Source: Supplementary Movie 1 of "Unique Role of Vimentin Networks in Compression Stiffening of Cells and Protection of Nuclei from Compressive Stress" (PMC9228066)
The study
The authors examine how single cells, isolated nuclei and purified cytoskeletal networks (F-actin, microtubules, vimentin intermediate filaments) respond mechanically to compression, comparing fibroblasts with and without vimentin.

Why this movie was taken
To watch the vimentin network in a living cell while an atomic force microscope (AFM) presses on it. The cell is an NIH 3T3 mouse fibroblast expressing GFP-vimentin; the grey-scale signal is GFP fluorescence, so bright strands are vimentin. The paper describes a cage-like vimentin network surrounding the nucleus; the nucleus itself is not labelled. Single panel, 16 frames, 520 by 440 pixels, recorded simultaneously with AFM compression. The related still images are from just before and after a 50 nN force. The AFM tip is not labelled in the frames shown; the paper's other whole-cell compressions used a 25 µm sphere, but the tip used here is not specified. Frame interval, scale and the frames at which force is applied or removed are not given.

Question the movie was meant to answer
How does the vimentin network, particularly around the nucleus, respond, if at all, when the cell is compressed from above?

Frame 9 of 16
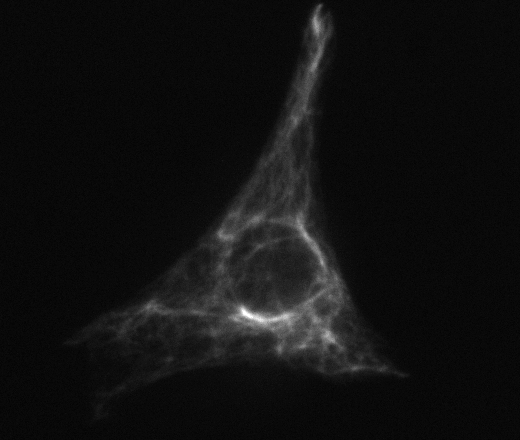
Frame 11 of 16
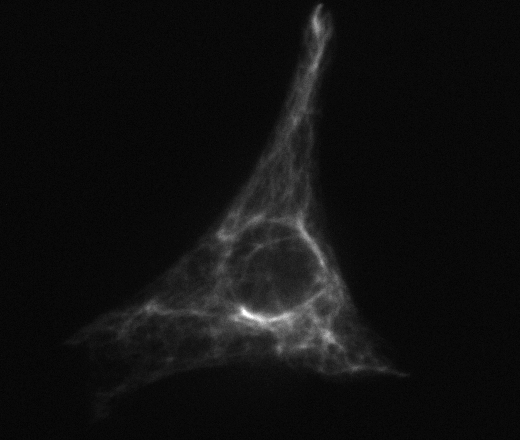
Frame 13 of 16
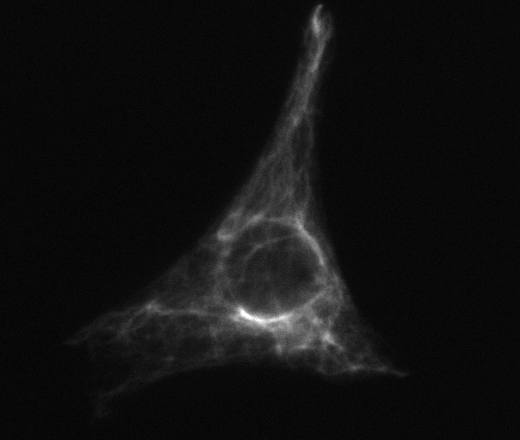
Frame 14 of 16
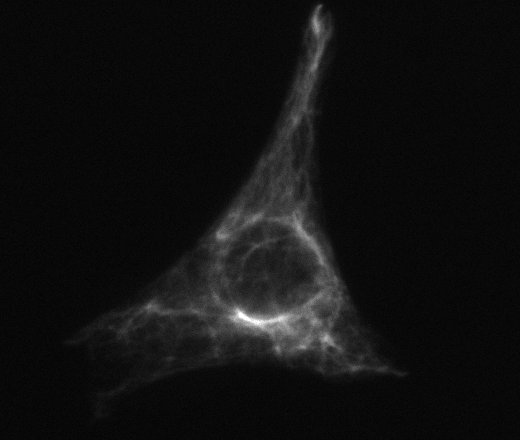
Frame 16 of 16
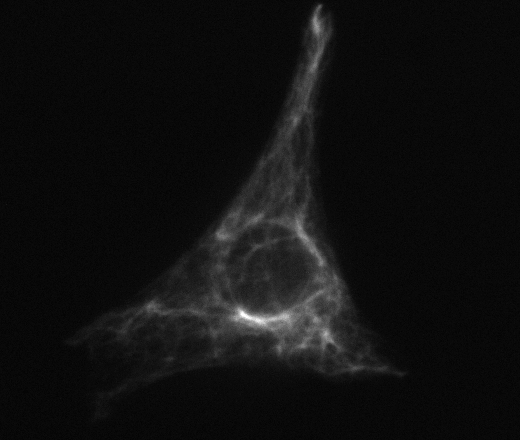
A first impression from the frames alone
The cage recovers its size in one frame but keeps a sideways displacement. Seen in the frames: the nuclear space widens by about 3% by frames 14-15 and returns to its earlier width at frame 16. The flank bundle, the arching strand and the thick bundle stay shifted toward the thinly lined flank, by about 2% of a nuclear width for the cage, while the extension tips stay nearly in place. Inference: nuclear shape and nuclear position may be governed by two mechanical elements, a fast elastic one (nucleus plus cage) and a slow or slipping one (the attachments that centre the nucleus in the cell). Stretchable, strain-stiffening vimentin is known from other work, but a shape-memory and position-memory split is not described in the background. A tip still touching the cell at frame 16 is the main alternative.

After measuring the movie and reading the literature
Pressed nuclear cage regains size, stays partly shifted
In one fibroblast pressed once by an AFM probe, the vimentin cage around the nucleus widened by about 2-3% and slid about 3 pixels sideways; in the single later frame its size was back to normal while its upper and middle parts were still about half as far off, but the probe may still have been touching the cell.

What cannot be tested comes first. This is one cell, one press and one post-peak frame. There is no force trace, no frame after proven tip clearance and no second movie. Cause and mechanism are untested.

What is seen: from frame 12 the vimentin cage widens and slides left while the outlying network stays still. At frame 15 the translation is -2.89±0.29 px and the dilation 2.50±0.82%. At frame 16 the dilation is 0.15±0.27% but the translation is still -1.40±0.13 px. At that frame 45 of 53 cage points lie more than 0.5 px left and none right, against 3 left and 4 right of 46 far points. Of the 46 cage points that moved more than 1 px, the median recovery is 54%. Patch size, blur and haze do not explain this.

The first reader's picture needs correcting. The thick lower bundle largely returns (10 points, -2.14 to -0.18 px). The right flank does not stay shifted; it moves further left on unloading (9 points, -0.3 to -1.23 px). A small rotation appears, at about 2.6 standard errors. The cage had also crept right before loading, so the offset from frame 1 is only about 0.85 px. This is an uneven residual, not a rigid sideways displacement.

Does size recover by a faster element than position? Frame 16 is off the loading path in translation: frame 12 has the same bleach-corrected brightness but one fifth of the shift. Yet frame 12 also has no measurable dilation, so zero dilation at frame 16 is just what light contact looks like and is not evidence for a separate fast element. Brightness remains 25-35% of the peak excess above the bleach trend, and nuclear contrast is still low. Both suggest the tip is still near or the cell has not regained its height; that brightness reports tip proximity is inference. Tip drag, tilt or adhesion would leave the same picture. I put loading hysteresis with residual contact or relaxation at about 60% and the two-element idea at about 20%.

The paper does not report the offset. It states no visible cage change. Figure 2, the only figure of this experiment, and the supplement give no displacement or recovery; Figures 3, 4 and Supplementary Figure 1 do not show it. The nearest paper opened, PMC5784156, found full height recovery after AFM and nuclear motion during adhesive withdrawal. Residual displacement in a viscoelastic cell is ordinary. What is left as new is an in-plane measurement in one cell. The decisive test is the synchronised force curve with frames after tip clearance.

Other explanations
1. Two mechanical elements, fast elastic cage and slow or slipping centring attachments (first reader). For: translation keeps about 48% while dilation is within error of zero; far network fixed. Against: the lower bundle recovers about 90% and the right flank moves the other way in time, so one lagging 'position' is too simple; f12 shows zero dilation too; tip probably not clear. About 20%.
2. Exactly the same state as an earlier, lighter loading frame. For: brightness and dilation match f12. Against: translation is five times f12's; field cosine with f13 is 0.67. About 10%.
3. Focus change showing different layers of a sloped cage. For: reduced nuclear contrast, second left rim in f14-15. Against: blur and haze do not create shifts. Synthetic blur does not test a real change of layer, so this is not excluded; about 8%.
4. Stage drift: excluded. Cell's own creep: the pre-load creep ran rightward; about 2%.

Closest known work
Nearest: PMC5784156 (opened, passages): AFM compression with side-view imaging; no measurable change of nuclear or cytoplasmic height after retraction, and nuclear motion during adhesive rupture of a fibronectin-coated bead. Same: shape recovers after AFM, and tip withdrawal can move the nucleus. Differs: vertical plane, no vimentin; no lateral offset in the passages read.
PMC9228066 (source, opened): same movie, reports no visible cage change.
PMC13322966 (opened, passages): vimentin anchored to fibrillar adhesions holds a deformed nuclear shape for about 1 h. Differs: shape not position, longer time, no AFM.
PMC6453879 (opened, passages): non-axisymmetric AFM indentation in NIH 3T3 cells with an actin cap. Differs: no recovery of position.
PMC12004926 (opened, no passage matched).
Left as new: only the measured in-plane offset and its unevenness in this one cell. Searches showed no size/position recovery split, but I judged them from titles and openings, and older microneedle papers I remember were not retrievable.

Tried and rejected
- Stage drift: rejected with 46 far points.
- Blur or haze as a cause of false shift: rejected by synthetic tests; a true change of focal layer is not excluded.
- f16 as an exact repeat of a loading frame: rejected for translation, but NOT for dilation, which matches f12.
- First error bars: patches overlap, so independent bootstrap errors were too small; replaced by block bootstrap over 15 blocks. The rotation weakened to about 2.6 SE.
- Rim line profiles for width: ambiguous because the left rim splits in f14-15.
- Box fit of the straight flank bundle: ill-conditioned along its length.
- Failed runs: a check (library argument), a check (no output).

